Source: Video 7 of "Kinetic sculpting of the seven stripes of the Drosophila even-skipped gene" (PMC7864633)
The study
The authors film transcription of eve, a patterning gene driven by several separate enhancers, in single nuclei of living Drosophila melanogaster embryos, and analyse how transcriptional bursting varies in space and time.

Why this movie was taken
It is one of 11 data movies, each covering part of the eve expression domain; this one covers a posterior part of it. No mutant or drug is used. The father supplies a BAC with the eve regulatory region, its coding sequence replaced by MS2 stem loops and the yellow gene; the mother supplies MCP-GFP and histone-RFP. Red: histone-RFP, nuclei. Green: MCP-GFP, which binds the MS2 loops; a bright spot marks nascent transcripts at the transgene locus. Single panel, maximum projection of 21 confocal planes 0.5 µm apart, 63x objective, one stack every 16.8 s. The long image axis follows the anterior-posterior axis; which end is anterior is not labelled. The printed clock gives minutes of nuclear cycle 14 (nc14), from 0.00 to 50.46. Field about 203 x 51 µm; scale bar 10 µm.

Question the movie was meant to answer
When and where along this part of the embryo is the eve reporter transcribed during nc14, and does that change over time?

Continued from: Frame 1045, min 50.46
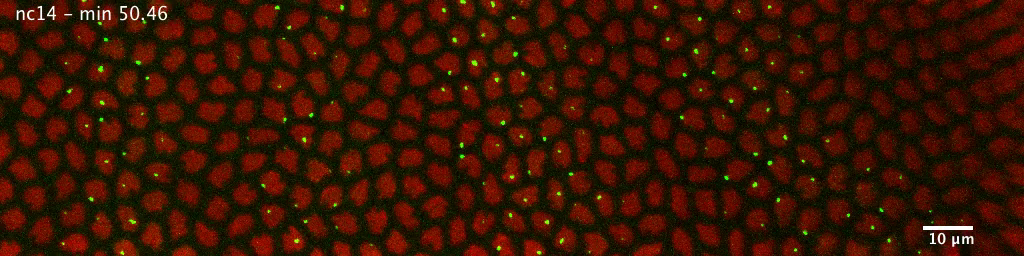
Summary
Each nucleus carries one paternal eve reporter whose enhancers read local activators and gap repressors, as known from other work. MCP-GFP spots report nascent RNA there. The nuclei finished dividing in a wave during the first 2 min or so, swelled, and from about 1.2 min moved toward the early-dividing end, returning by about 6 min. Transcription began as one probable spot near 4 min, persisted in about nine nuclei by 6.4, and reached roughly 45 by 8.4, 75 by 11.3 and 138 of some 300 by 17.4. Activity was at first scattered and broad, with neighbours switching on independently. Between 18 and 30 min it withdrew from the interstripes, leaving four bands. Loci in the interstripes faded over minutes, as expected when loaded polymerases run off, probably under rising repression. From about 30 min the bands crept toward the late-dividing, anterior end, mainly by switching nuclei on ahead and off behind. Within stripes, loci kept fluctuating. After about 46 min nuclei deformed and crowded, perhaps near gastrulation.

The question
The movie answers when and where the reporter is transcribed clearly, but why only partly. No spots appear at 0.00, one probable onset at 4.35, scattered activity at 8.41, and four bands at 30.45 that persist, displaced, at 50.46. The pattern therefore changes from silent to broad to striped, then shifts anteriorly. Orientation is not labelled here, but the study's companion animation of this embryo assigns the bands to stripes 4–7, with stripe 7 at the early-dividing end. Between 30 and 50 min the stripe 4 band moved about 8 µm relative to its nuclei, and the other three roughly 11–13 µm. Nuclear movement contributed little to the shift of stripes 4 and 5 and perhaps a quarter of the displacement of stripe 7, where the band's slant makes the estimate rough. Weak transcription could go undetected. Without gap-protein markers, repression cannot be separated from activator loss.

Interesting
First, transcription did not follow the order of mitotic exit: lasting spots appeared first in the late-dividing half, and typical onset was latest, near 18 min, at the early-dividing end. Local activators may outweigh the head start from dividing earlier. Confidence is good for the order, lower for the cause. Aligning each nucleus's onset to its own anaphase across embryos would test this.

Second, the nuclear array moved some 4 to 10 µm toward the early-dividing end and mostly returned, with motion graded across the field and reversal starting at the early end. Asynchronous division may push the shared cortex, which then recoils. The movement is certain, its cause less so. Filming labelled actin and microtubules while perturbing each would help.

Third, two adjacent nuclei near the late end, probably sisters from one of the last mitoses there, stopped growing, condensed, shrank, and vanished at about 28 and 31 min. In other embryos, sister pairs from defective divisions are expelled from the cortex (PMC13197460), which may be happening here. Breakdown in place remains possible. Deeper stacks with envelope and DNA-damage markers would distinguish them.

